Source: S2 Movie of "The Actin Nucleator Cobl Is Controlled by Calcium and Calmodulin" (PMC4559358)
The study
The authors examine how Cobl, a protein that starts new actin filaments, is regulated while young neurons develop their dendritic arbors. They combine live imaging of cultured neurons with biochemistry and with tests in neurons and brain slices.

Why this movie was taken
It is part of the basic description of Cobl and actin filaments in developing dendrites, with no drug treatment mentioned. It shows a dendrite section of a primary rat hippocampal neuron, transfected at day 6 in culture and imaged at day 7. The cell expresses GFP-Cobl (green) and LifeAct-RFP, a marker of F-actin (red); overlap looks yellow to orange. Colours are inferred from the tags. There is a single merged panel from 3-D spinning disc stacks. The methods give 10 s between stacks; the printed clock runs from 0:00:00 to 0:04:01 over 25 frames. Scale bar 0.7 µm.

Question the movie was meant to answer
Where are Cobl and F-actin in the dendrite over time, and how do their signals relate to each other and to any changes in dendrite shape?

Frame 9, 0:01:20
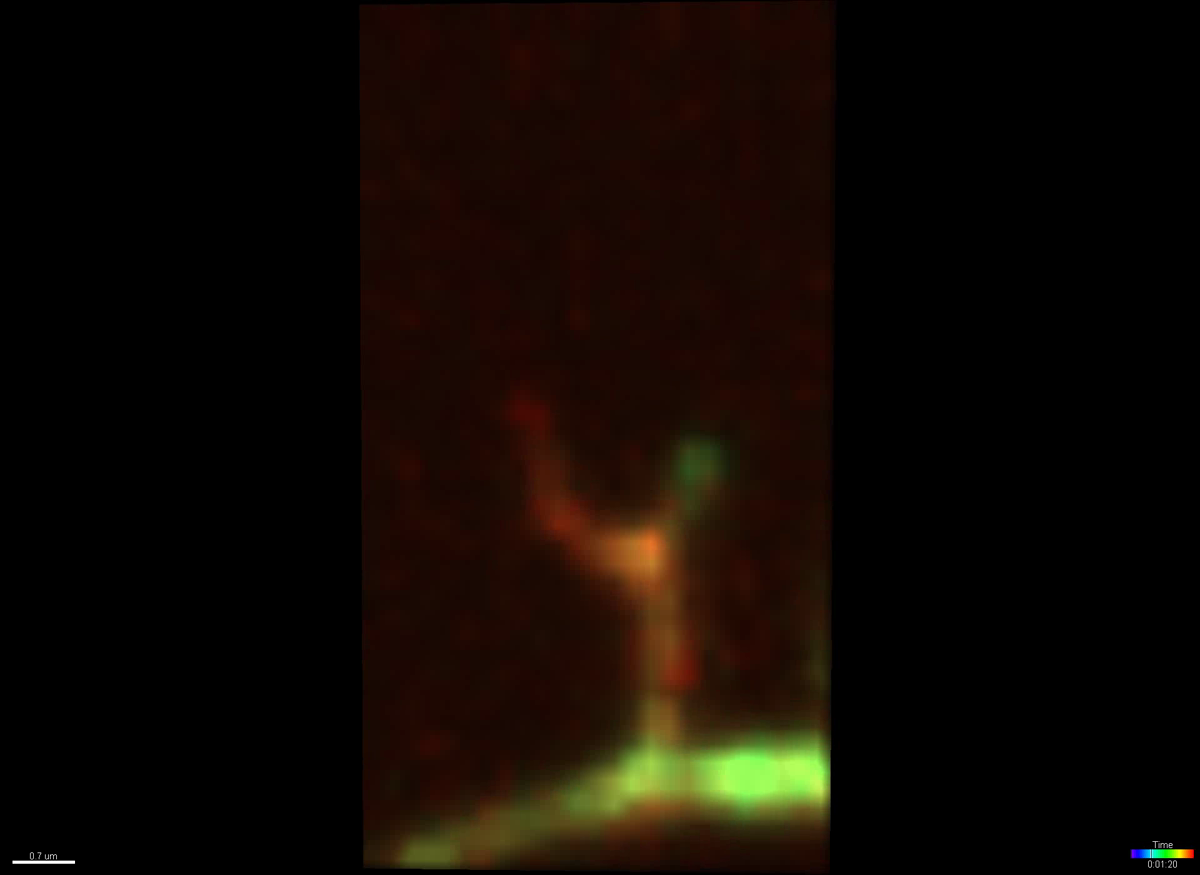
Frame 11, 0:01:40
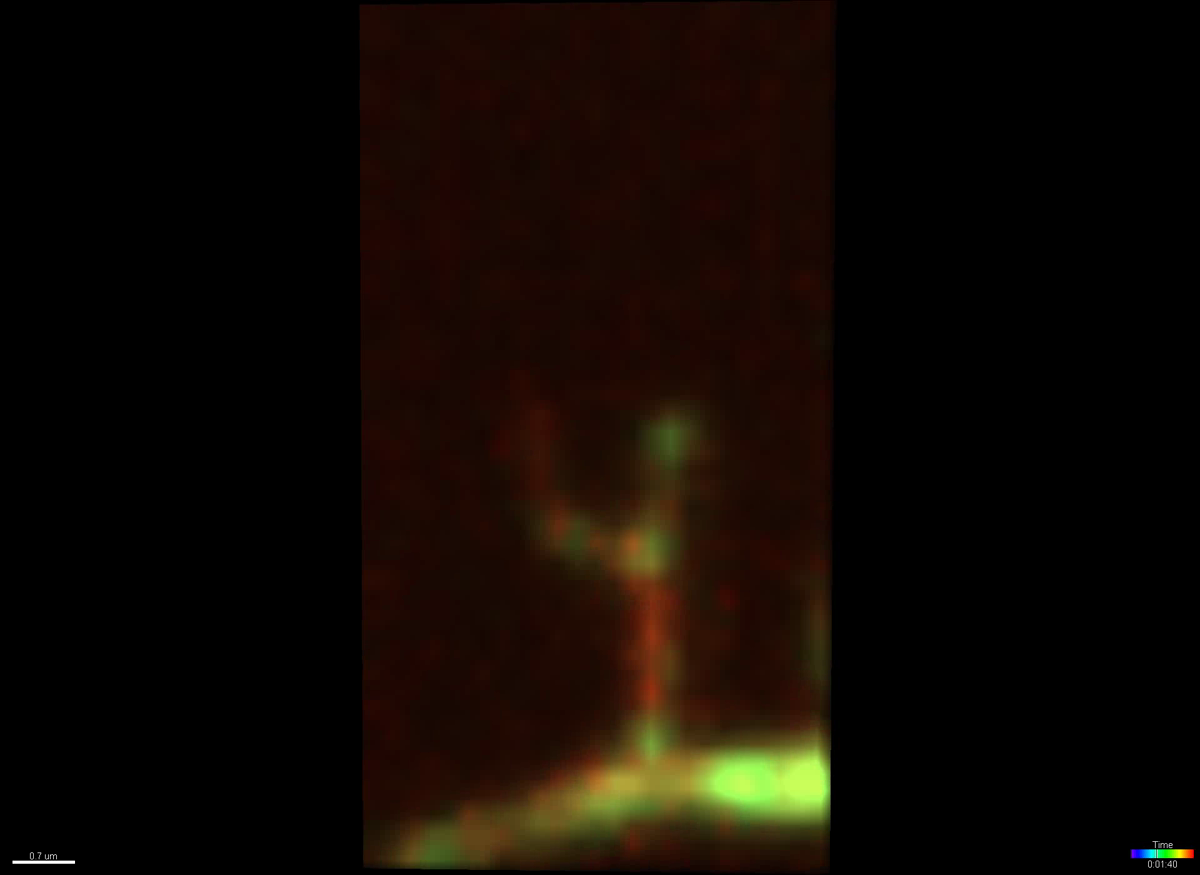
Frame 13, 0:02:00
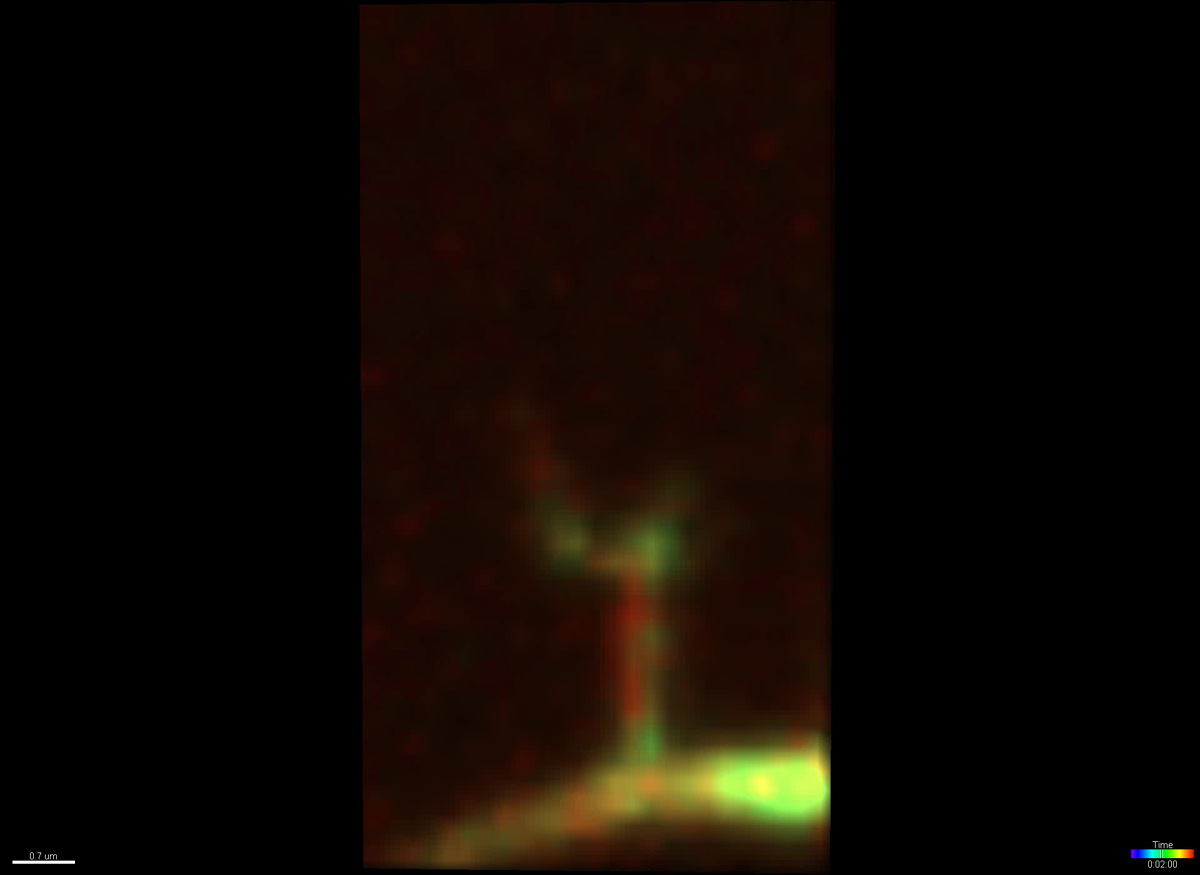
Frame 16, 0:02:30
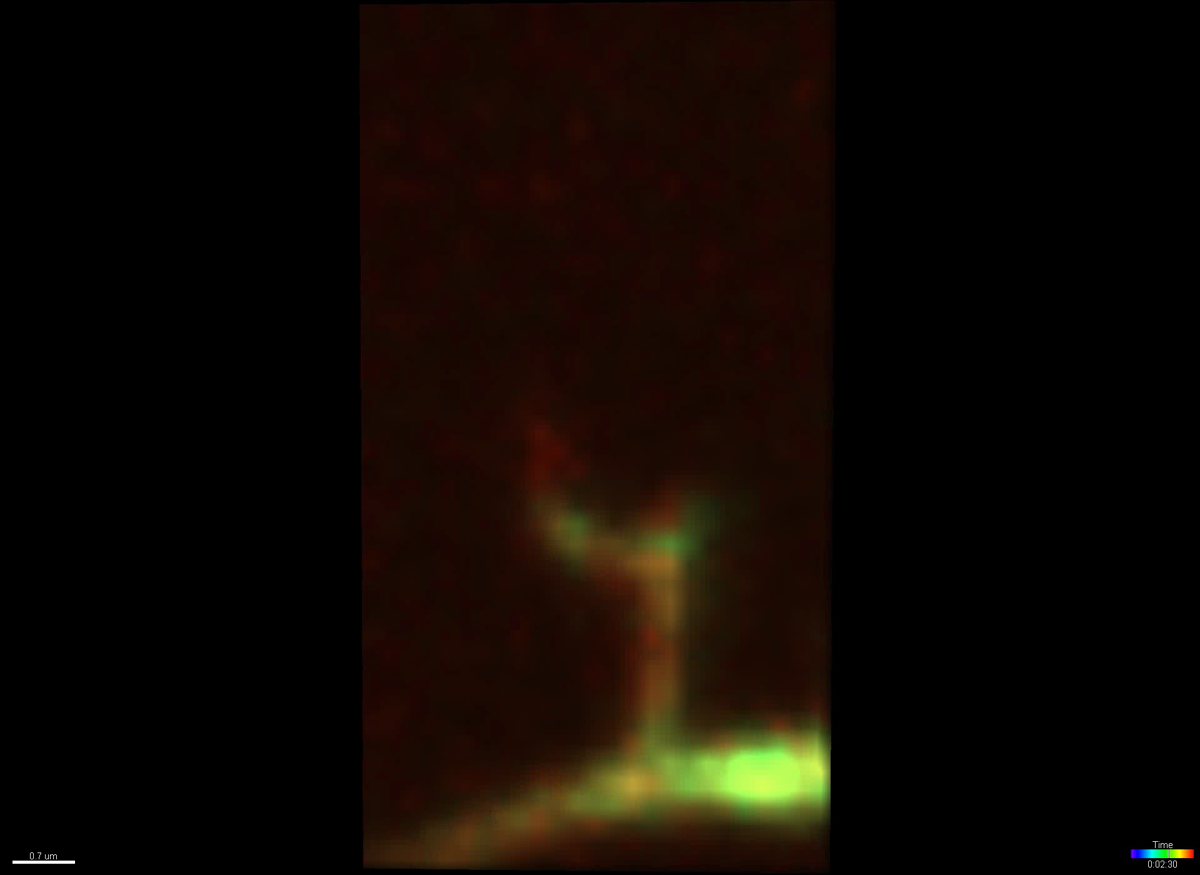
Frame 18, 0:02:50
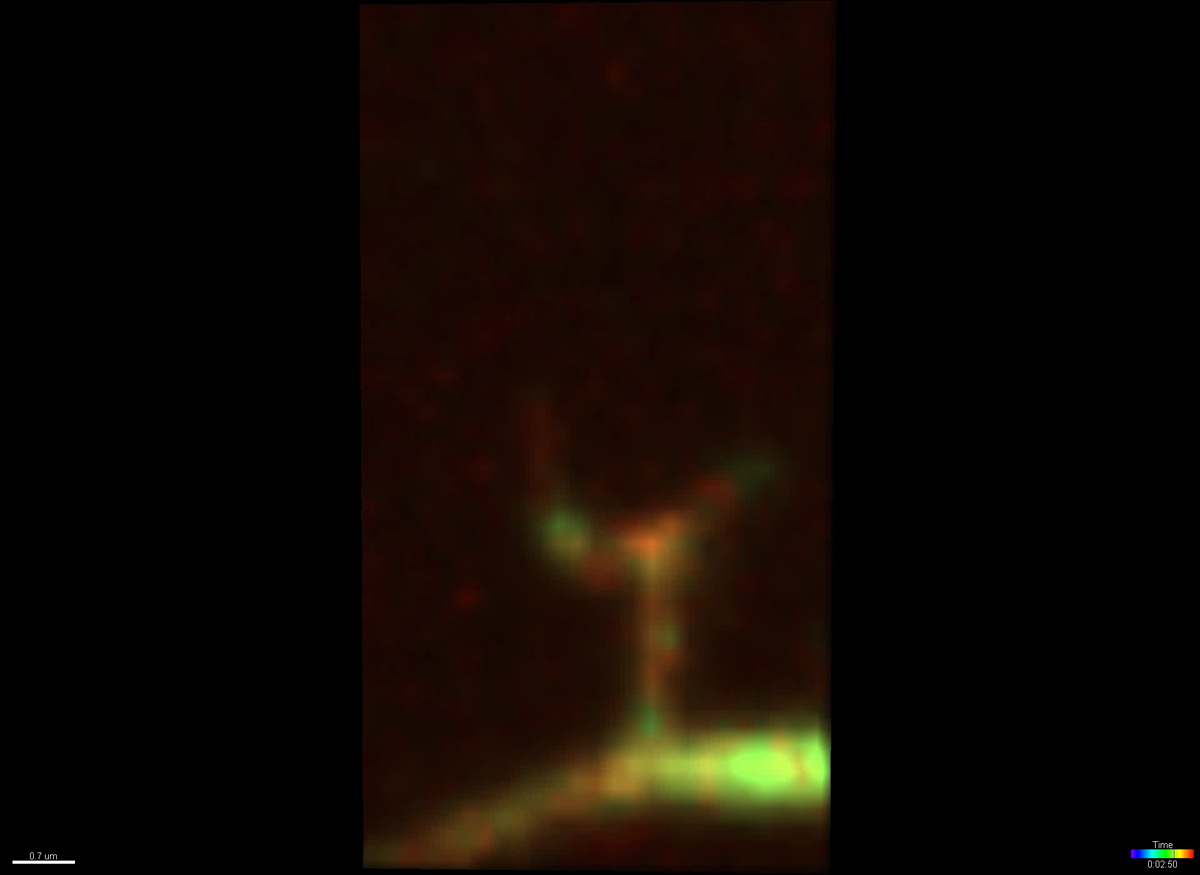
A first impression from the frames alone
The elbow launches an arm twice, once with Cobl leading F-actin and once with F-actin leading Cobl. Seen: before the first outgrowth, elbow Cobl peaks at 1:00 and F-actin at 1:10. Before the second, Cobl sits at the corner at 2:30, but total elbow F-actin rises by 2:50 and Cobl follows at 3:00. Both arms emerge from the same corner. A purely Cobl-first trigger does not explain the second order. Feedback in which filaments retain Cobl, or activation of Cobl already present, are inferences. The 10 s sampling and sequential channels limit the ordering: the 1:00 corner Cobl could be the first sign of the spur, caught in a later exposure.

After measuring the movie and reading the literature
Claimed order swap at a dendrite bend unproven
At one bend in a young dendrite branch an arm grows out, shrinks and grows again; the actin-starting protein Cobl builds up before actin filaments the first time, but the apparent reverse order the second time depends on how it is measured and could be chance.

The decisive test, fast simultaneous imaging of many launches, cannot be run: this is one elbow in one movie, with one outgrowth and one regrowth, and no other supplied movie has an actin marker.

A thin side process has a bend. From it an arm grows, shrinks to a stub and grows again much further. The first reader proposed that Cobl led F-actin the first time and F-actin led Cobl the second.

The first half holds in this event. Elbow Cobl peaks at frames 6-7 and F-actin at frame 8; Cobl leads in 91-98% of re-measurements. This is the paper's own result, marked in Fig 1E.

The second half is not established. F-actin does step up at 2:50 and Cobl at 3:00. But the answer depends on the threshold: F-actin is earlier at a quarter of its rise (96%), the two tie at half, and Cobl is earlier at three quarters (96%). Cobl's peak is earlier in 214 of 300 re-measurements, tied in 83 and later in 3. At the corner Cobl peaks first in 241 and ties in 59, although its own peak time is split between frames 15-16 and 19-20. The printed panels look Cobl-first, but omit 2:50.

The early F-actin rise counts against me. Using the elbow's own fluctuations, a true one-frame Cobl lead would imitate it in 1-9% of simulations and zero lag in 10-29%. So the second lag is probably shorter than the first; a reversal is possible but not shown. The colours also disagree in position by several display pixels in some frames, and in frame 19 the arm sits in two places, so the structure moved between exposures.

What survives is modest. The second outgrowth is regrowth from a stub, and the arm lengthens at frames 17-18 before the elbow regains Cobl at 19. Published Cobl maxima average 25-40 s before protrusion, so this one is late. The base burst may accompany regrowth rather than trigger it; that is inference, since early corner Cobl or F-actin could be the trigger.

S1 Movie shows the same retract-and-relaunch habit, with weaker Cobl before one relaunch, though S1 Fig marks Cobl before each of three initiations. The 2021 Cobl-like paper found Cobl-like and syndapin I before first and second attempts alike. Fly work shows branches starting from pre-formed or new actin.

Verdict: both outgrowths, and Cobl first in the first, are real and published; the reversal is not demonstrated, and its mechanism is untested.

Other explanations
1. Real reversal, filaments retaining or recruiting Cobl. For: F-actin steps at 18, Cobl at 19; early-rise test favours it. Against: tie at half rise, Cobl-first or tied peaks, possible corner Cobl at 15-16. About 15-20%; recruitment by filaments is untested.
2. Regrowth of a surviving stub, elbow signals accompanying growth. For: length rises at frames 17-18 while core Cobl is flat (93, 89) until 19; the Cobl maximum at 3:00-3:11 comes after growth resumes at 2:40, whereas published Cobl maxima average 25-40 s before protrusion. Against: corner Cobl at 15-16 in 175 of 300 trials, and F-actin from 17-18, could trigger it; the first length steps are small. About 35%; compatible with the best explanation.
3. Thickness change lifting both channels. For: no volume marker; zero-lag r 0.71-0.92. Against: red/green ratio changes at frames 8-9; GFP (source Fig 1D) and mCherry controls do not enrich at such sites. About 15% as main cause.
4. Pre-existing F-actin re-used, as in source Fig 1A where F-actin-rich sites predate the calcium signal. Needs no actin-to-Cobl recruitment. About 15%.

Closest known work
Nearest: PMC4559358 (source, passages read): same movie and Cobl-first claim; no reversal reported.
PMC8282341 (passages read): Cobl-like and syndapin I accumulate before both first and second attempts from a site; Cobl, CaM, Cobl-like and syndapin I maxima average 40-25 s before protrusion. Different main protein; no F-actin order for relaunches in the passages read.
PMC4559444 (commentary, passages read): repeats that the Cobl maximum precedes actin patches.
PMC6168249 (passages read): in fly neurons actin blobs pre-locate at 83% of new branches; no Cobl imaging.
PMC12516318 (passages read): fly branches start from de novo or pre-formed actin; Spire dispensable for some pre-formed ones. Closest precedent for two starting routes.
PMC4381785 (passages read): actin patches precede 89% of exploratory filopodia in hippocampal neurons.
PMC8352590 and PMC5651867 (abstracts only): actin-driven myosin recruitment, and multi-cycle filopodial extension.
Left as new: only the untested possibility that a relaunch in this one process starts before base Cobl re-accumulates.

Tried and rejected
One-channel brightness jump at 18-19: none. Bleed-through correction: moves second-round peaks towards Cobl first. Fixed ROI: F-actin half rise 19.0-19.3, Cobl 18.1-18.8, order reversed. Cross-correlation: best lag zero in both episodes, too coarse. Claim that corner Cobl is first in both rounds: weakened after jittering the ROI. Claim that noise fully accounts for the early F-actin rise: weakened, it is 1-29% by simulation depending on assumed lag and noise. Per-channel peak positions in a check hit the search edge and were not used. The S1 arm trace is crude, checked by eye.

